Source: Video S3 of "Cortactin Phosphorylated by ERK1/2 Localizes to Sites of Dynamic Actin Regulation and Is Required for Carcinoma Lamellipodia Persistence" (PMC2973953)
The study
The authors study cortactin, an actin-binding protein, and its phosphorylation at serines 405 and 418 in carcinoma cells. They compare the movement of the cell edge after EGF in cells with different forms of cortactin.

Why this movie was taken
It is the wild-type add-back condition. MTLn3 rat mammary adenocarcinoma cells were transfected with siRNA against rodent cortactin and, 48 h later, with mCherry-beta-actin (red) and GFP-tagged wild-type cortactin (green; human according to the text). Cells on fibronectin-coated glass were serum starved, given 100 ng/ml EGF and imaged at once by swept-field fluorescence microscopy. The caption lists red and green channels, but the first and last frames look green only, so it is unsure whether red is shown. One panel. The methods give one image every 5 s for 15 min (181 frames); this file has 91 frames, so its frame interval is unsure. No clock or scale bar is visible in the frames supplied.

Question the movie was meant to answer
How do the cell edge and its lamellipodia behave over time after EGF when endogenous cortactin is replaced by the wild-type GFP-tagged form?

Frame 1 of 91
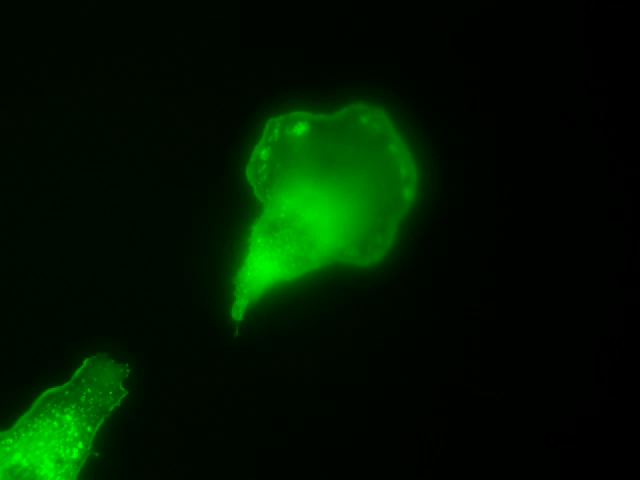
These are mammary carcinoma cells crawling on fibronectin, with their own cortactin targeted by siRNA and GFP-tagged wild-type cortactin supplied instead, so the signal most likely reports where that protein sits. From other work, EGF receptor signalling drives Arp2/3 to build branched actin that pushes the membrane out as a lamellipodium; cortactin binds Arp2/3 and filaments and stabilises the branches, and ERK, or PAK1, can phosphorylate it at serines 405 and 418 (PMC5675706). This wild-type cell is the reference for whether the edge protrudes, holds or retracts when those sites are intact.

The fully visible cell is already polarised, with a broad, thin front, a thicker body and a narrow tail ending in a fine strand, probably a retraction fibre. Cortactin gathers in clusters just behind the front, which could be ruffles, adhesion-linked actin or invadopodium precursors. It shows only a faint band along the edge itself: this cell is out of focus here, so the frame cannot tell how much cortactin sits at the margin. The brighter body partly reflects its thickness. The neighbouring cell, which is in focus, carries a sharp rim along one flank, small spikes at its tip, and many internal puncta, perhaps actin-coated endosomes. Imaging began right after EGF, so this front may predate the stimulus; one frame cannot show whether it is advancing.

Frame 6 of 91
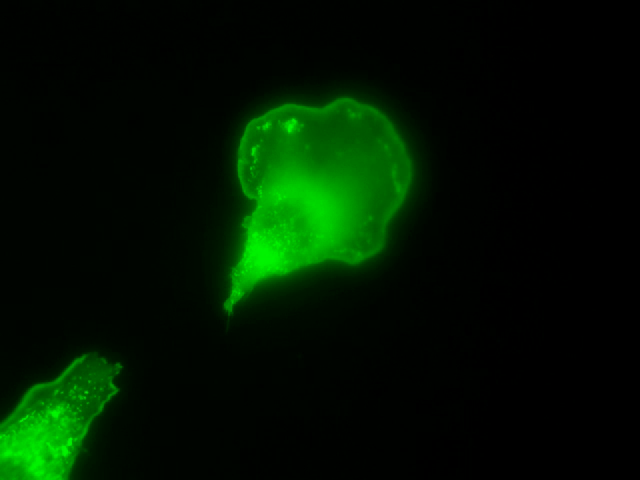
The polarised cell is crawling from the start: its front extends while its thick body moves up behind it. The lamellipodium gains most clearly at the top and upper-left, where the angular outline has filled out into a smooth curve; the opposite flank has gained a little, and the lower lobe almost nothing. Both cells shift together, which is stage drift, so I judge advance against the cortactin clusters and the neighbour. The clusters stay put relative to the neighbour, while the edge pulls away and leaves a wider band of thin cytoplasm. This suggests that they are actin structures tied to the substrate, such as adhesion-linked actin or invadopodium precursors, and makes mobile ruffles less likely.

The thick perinuclear body advances by about a quarter of a nuclear diameter, at least as far as the front, and the tail's blunt end begins to follow, so the front is not simply spreading ahead of a stationary body. A cortactin rim becomes visible along much of the edge, where new Arp2/3 branches would be expected, but it appears as the focus improves and is not evidence of fresh recruitment. The timing fits an early EGF response, but there is no pre-stimulus frame to prove it.

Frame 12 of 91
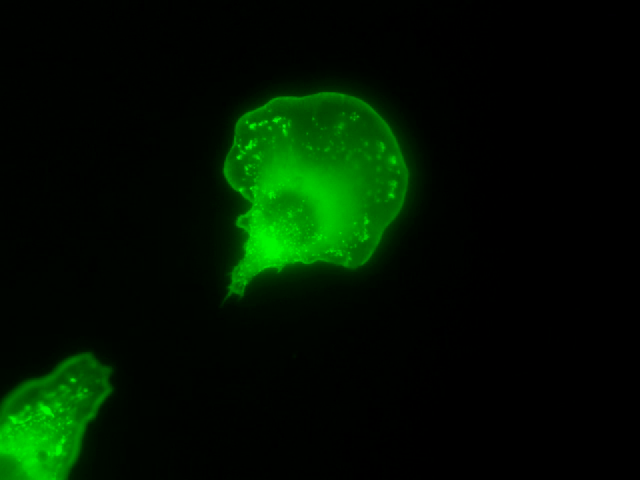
The polarised cell keeps crawling, and the concave stretches of its front now push forward fastest: the dip in the top edge has bulged into a smooth arc, and the notch above the lower lobe has largely filled in. On the left flank one lobe bulges outward while the edge just above it stalls, so protrusion is locally controlled. Cortactin lines the advancing rim, consistent with continued branched-actin assembly there, with no clear large-scale withdrawal.

The body and nucleus move forward together, again by about a quarter of a nuclear diameter, and the tail now clearly retracts: its blunt end draws toward the body, leaving short spikes and a strand, probably through actomyosin pulling as rear adhesions release.

Behind the edge, cortactin appears in many more discrete spots. The first jump is largely a focus change, which also resolves the early clusters into groups of puncta, but spots on the right flank continue to sharpen and brighten afterwards, so some recruitment is possible. The older clusters stay nearly fixed after drift, supporting substrate-linked actin, although the scattered spots could be actin-coated endosomes.

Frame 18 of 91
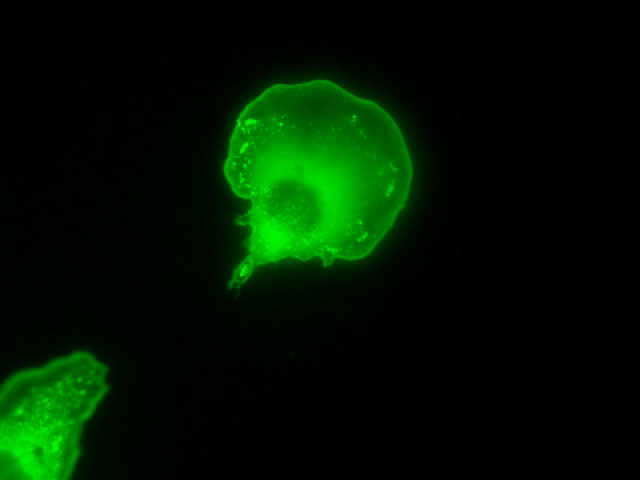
The polarised cell is still crawling, now with its front at its most active: about two-thirds of the edge is advancing, while the nucleus and thick body keep following, a little more slowly than before, and the rear edge withdraws. Allowing for drift, the top gains most, the outer flank less, and the top's concave stretch fills in. The left lobe stops advancing and slips back slightly, while the stretch above it only holds its place. Cortactin still lines the advancing edge, so it remains where branched actin is expected during sustained protrusion.

The underside of the lower lobe retreats, leaving a short spike beside a cortactin cluster, probably where an adhesion still holds. The tail thins and its strand shortens to small spikes, consistent with actomyosin pulling against weakening rear adhesions.

Many cortactin spots behind the front fade, while the survivors stay fixed to the substrate. The neighbour has gone further out of focus, so focus may contribute, but neighbouring clusters fade unequally, suggesting real turnover. Substrate-linked actin still fits, but these structures look less permanent than I implied earlier.

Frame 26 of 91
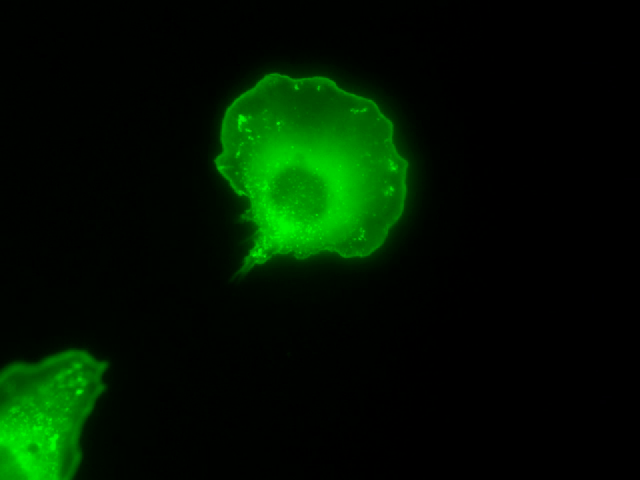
The polarised cell's front changes from uniform spreading to alternating local protrusion and withdrawal, while its body keeps moving forward. The upper-left shoulder advances, burying the old notch there. The upper outer flank, smooth before, turns scalloped from about the middle of the interval and draws back between projecting points. One point lies beside a persistent cortactin cluster, so adhesions there may pin the membrane while contraction or reduced polymerisation lets neighbouring stretches fall back. The left lobe similarly sharpens into a corner as its underside withdraws.

Cortactin still lines even the retreating stretches, so its presence alone does not ensure net advance. New cortactin spots also appear just behind the top edge late in the interval, possibly new substrate-linked actin; several older clusters keep fading in place.

At the rear, the lower lobe's spike is absorbed early, probably as its attachment releases. The tail's cortactin-rich mass pulls inward, leaving thin strands, and the nucleus follows, supporting crawling over simple spreading.

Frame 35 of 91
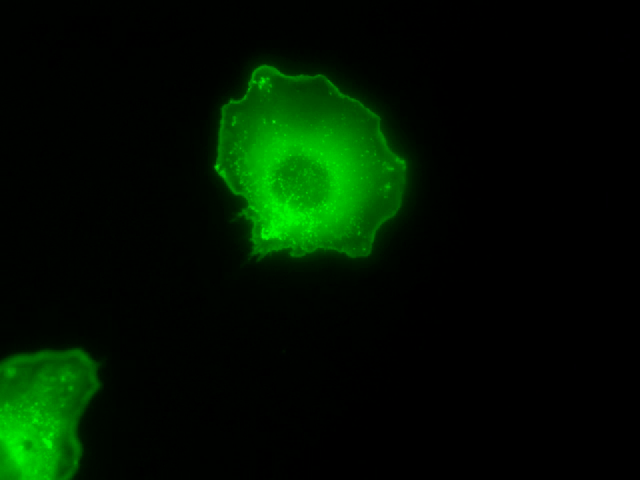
The polarised cell's early spreading gives way to local withdrawal, and its smooth front becomes a polygon of straight or concave edges between projecting corners. The upper-left shoulder, advancing before, first scallops and then falls back into a deep notch. The upper outer and lower flanks also retreat. Protrusion has not stopped: the outer lobe bulges forward and then draws back, the top lobe advances late, and shallow dips on the left flank refill. Probably polymerisation now outpaces contraction and retrograde flow only in patches.

Cortactin's rim persists on retreating stretches. Its cluster beneath the top edge brightens and then disperses as that lobe advances. Projections often retain clusters, while fading clusters accompany withdrawal on the outer flanks, supporting adhesion-linked pinning; the lower corner has no strong cluster, so the match is imperfect.

The tail's mass collapses into the body, leaving a blunt, spiky rear, and the nucleus keeps moving forward, as expected from rear contraction and adhesion release. The neighbour fills its concave upper edge while its tip withdraws.

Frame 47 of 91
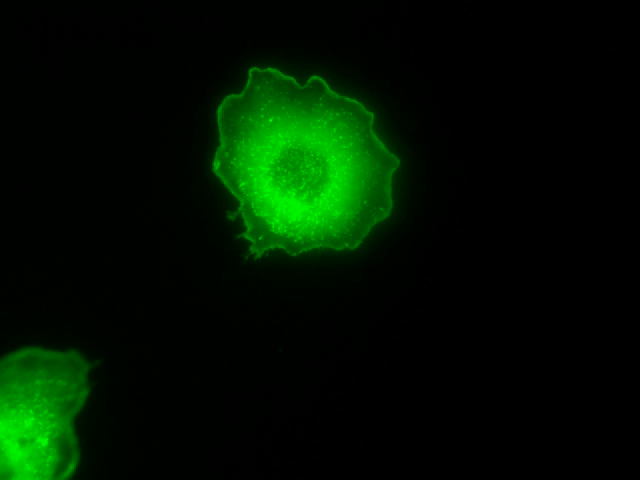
The polarised cell now loses ground overall, its footprint shrinking by about 4%, although its edge still cycles locally between protrusion and withdrawal. After allowing for drift, the upper-left shoulder scallops, then refills into a rounded lobe. Along the top, a small lobe bulges beside a newly formed notch, while the lower outer corner steadily draws back. Far more of the edge retracts than protrudes. Cortactin's rim nevertheless stays nearly continuous, so actin assembly probably continues but is slightly outweighed by retrograde flow and contraction.

Cortactin clusters beneath the top lobe and outer flank fade by mid-interval, yet the outer point survives with little movement. That weakens my idea that visible clusters pin the corners; adhesions lacking much cortactin could do so. Puncta multiply over the nucleus and the neighbour's patches fade, so a focus change may contribute.

The nucleus and thick body keep moving forward while the spiky rear edge barely moves, leaving a thin, cortactin-rimmed margin behind them. Rear retraction has therefore slowed, and the cell is becoming more radial. The neighbour's upper edge rounds outward as its tip withdraws, leaving a thin spike.

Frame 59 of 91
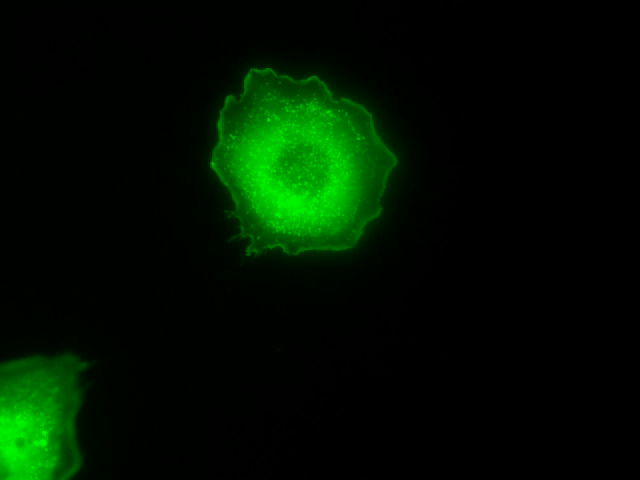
The polarised cell keeps shrinking slowly, by another 2-3%, as local withdrawal outweighs local protrusion. The notch in the top edge refills by mid-interval, while a new one opens further along toward the outer flank. The upper-left shoulder falls back, leaving a narrow projection beside a deep notch. The lower outer flank retreats steadily and turns concave between corners that hold. Cortactin's rim persists on both gaining and losing stretches, again suggesting that local polymerisation, contraction and adhesion decide the outcome.

The left corner sharpens around a cortactin cluster, as adhesion-linked pinning predicts, but the outer point holds without an obvious one, so pinning does not seem to require it.

Cortactin puncta become more prominent between the nucleus and the top edge, while those over the nucleus change little. That selectivity argues against focus alone; a redistribution of actin-coated endosomes or new actin foci is possible.

The nucleus advances slightly and the spiky rear hardly moves, so its thin margin widens. The neighbour's upper edge, previously rounding outward, flattens and withdraws.

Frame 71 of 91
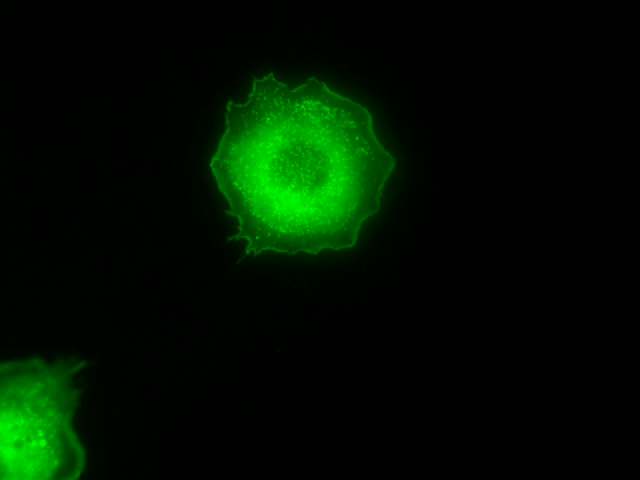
The polarised cell loses ground mainly along its upper-left side and the middle of its top edge, shrinking by a further 3-4%, and its crawl has stalled, with the nucleus and spiky rear nearly stationary. The notch beside the upper-left projection narrows at first, then the flank below draws in, leaving a thin projection behind. The top-left lobe also shrinks, its blunt end breaking into small points, and the edge beside it sinks into a deep dip. Contraction and retrograde flow probably exceed assembly there, with the points marking residual attachments.

Protrusion continues locally: the notch in the top edge toward the outer flank refills by mid-interval and stays filled. The left corner and outer point hold, and retreat of the lower outer flank slows. Cortactin's rim remains, though it weakens along the withdrawn upper-left edge. Puncta inside that flank fade as it retreats, consistent with lost adhesion-linked actin, but the left corner holds while its cluster dims, again arguing against any strict requirement for visible cortactin.

The neighbour's tip withdraws into spikes while its lower flank bulges outward, so it too redistributes its protrusion.

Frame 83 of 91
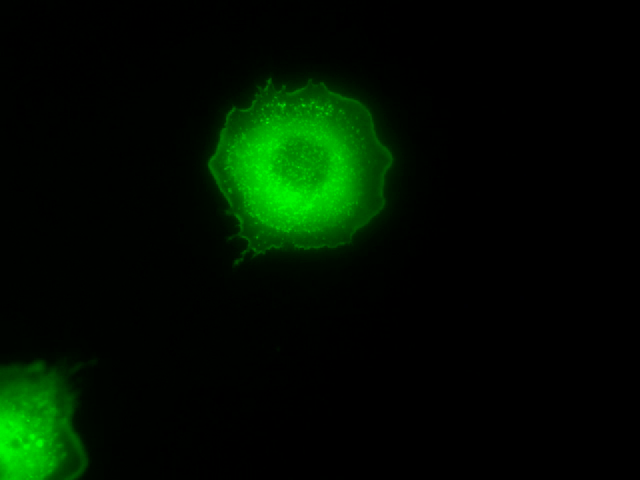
The polarised cell briefly recovers part of its recent loss on the upper-left flank, but still shrinks overall. By mid-interval the concave stretch below the narrow projection pushes out and absorbs most of it, with cortactin clearly lining the new edge; the gain is only about half of what was lost there, and the upper part slips back again by the end. Withdrawn edge can therefore restart protrusion, probably through renewed branched-actin assembly, but here it does not hold.

Meanwhile the neighbouring top-left lobe briefly draws out to a point, then collapses into fine spikes, as if contraction stripped back the lamellipodium and left residual attachments. The lower outer flank, retreating earlier, now bulges forward slightly, while the corner below it draws in and the outer point becomes blunter. The nucleus hardly moves, so these exchanges reshape the cell without clear crawling. A beaded, cortactin-containing strand becomes more distinct at the rear, probably a retraction fibre.

Cortactin puncta coarsen into a band behind the top edge, including behind the collapsing lobe, so they do not predict protrusion. Retrograde flow, new actin foci or endosomes could explain them. The neighbour's tip continues to withdraw while its lower flank edges outward.

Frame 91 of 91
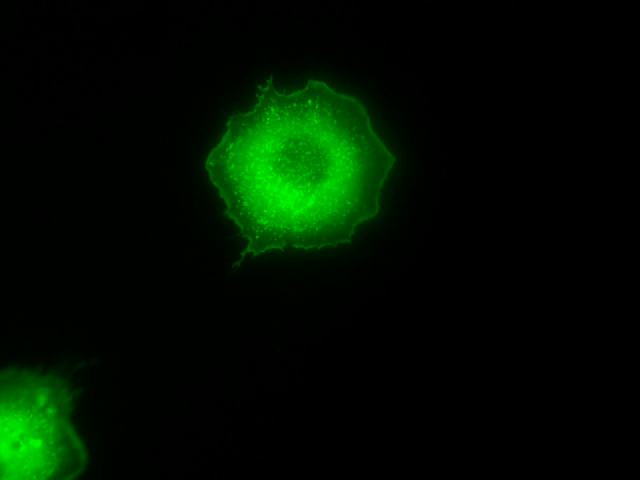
The polarised cell ends the movie still trading protrusion for withdrawal, with its nucleus nearly stationary. The lower-left flank fills out a little below a broadening left corner, absorbing small spikes, so it still protrudes beside the formerly inactive rear. Late in the interval, the points on the top edge join into a blunt lobe. Meanwhile the upper-left shoulder slips back, and the outer flank draws in, mainly below its point, which sharpens, as expected if adhesion holds the point while contraction or retrograde flow wins beside it. The collapsed top-left lobe does not recover and remains spiky.

Cortactin still rims gaining and losing stretches. Its band of puncta behind the top edge breaks into scattered groups, so those structures turn over or move.

Overall, this wild-type cell spread and crawled early, then gave up ground slowly, losing about a sixth of its peak footprint while still protruding in places. Whether serines 405 and 418 set that pattern requires the mutant cells. The neighbour's top edge withdraws while large internal cortactin patches brighten, possibly ruffles or endosomes.

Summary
EGF signalling is known to activate Arp2/3-driven branched actin, which pushes out lamellipodia; cortactin binds and stabilises the branches, while adhesions and actomyosin decide whether the edge holds. Times below assume 91 frames span 15 min (about 10 s each), which is unconfirmed.

The polarised cell began with a broad front, cortactin clusters behind it and a narrow tail. From 0 to about 3 min (frames 1–18) it crawled: the front spread into a smooth arc, the nucleus and body moved forward from the first frames, and the tail retracted. Its footprint peaked at about 3–4 min (frames 19–25). From about 3 to 6 min (frames 18–35) the front broke into concave stretches between corners and the tail collapsed into the body. Thereafter withdrawal outweighed protrusion to the end, and the cell lost about a sixth of its peak footprint. The nucleus slowed, nearly stalling by about frame 60, and a thin margin formed at the former rear, so the cell became nearly radial. Cortactin rimmed most of the edge once it was in focus. The neighbour withdrew its tip while a lower flank bulged outward.

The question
The movie answers this partly. In this wild-type add-back cell the edge first advances broadly (frames 1–18), then becomes scalloped (18–35), and finally alternates between local gain and loss with slow net shrinkage (35–91), when about twice as much of the edge retracts as protrudes. Lamellipodia are therefore not simply lost: some withdrawn stretches refill, as at the top edge between frames 47 and 55, but the upper-left flank recovers only part of its loss and the top-left lobe stays collapsed. Cortactin lines both gaining and losing edges, only slightly more strongly where they gain, so its presence does not ensure protrusion.

In the companion movies, one main cell each, the cortactin-depleted cell keeps spreading to nearly twice its area by about frame 60 and then holds, whereas the S405/418A cell stays near its starting size. This wild-type cell's early advance and slow shrinkage fit cortactin limiting how long lamellipodia last, but earlier work reported that cortactin enhances lamellipodial persistence (Bryce et al. 2005, listed in PMC5675706), and single cells cannot settle it.

Only one cell is fully visible here, with no pre-EGF frames or measured protrusion persistence. Knockdown is not shown and actin is not visible, so neither EGF nor cortactin can be credited with the pattern.

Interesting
1. The cell loses its front–rear polarity: the tail collapses, the nucleus becomes central and the former rear gains a thin margin, mostly because the body moves away from it. Uniform EGF may override existing polarity. I am confident of the change, not its cause. Compare mock stimulation with uniform and graded EGF, using Rac and RhoA activity sensors.

2. Corners persist while the edges between them draw in, and the outer point survives after its visible cortactin clusters fade. Adhesions with little cortactin may hold them under tension. I am fairly sure of the persistence, unsure of the mechanism. Image paxillin by TIRF, and cut corners by laser or inhibit myosin II.

3. Early substrate-fixed cortactin clusters fade, while many small puncta later surround the nucleus and build up behind the top edge (from about frame 50, densest at 71–83). Adhesion-linked actin may disassemble as EGF-driven endocytosis recruits cortactin, which is found on vesicles with internalised EGF receptor in other carcinoma cells (PMC3431376), but focus changes make this tentative. Test with labelled EGF, Rab5 and Arp2/3 markers, and z-stacks.

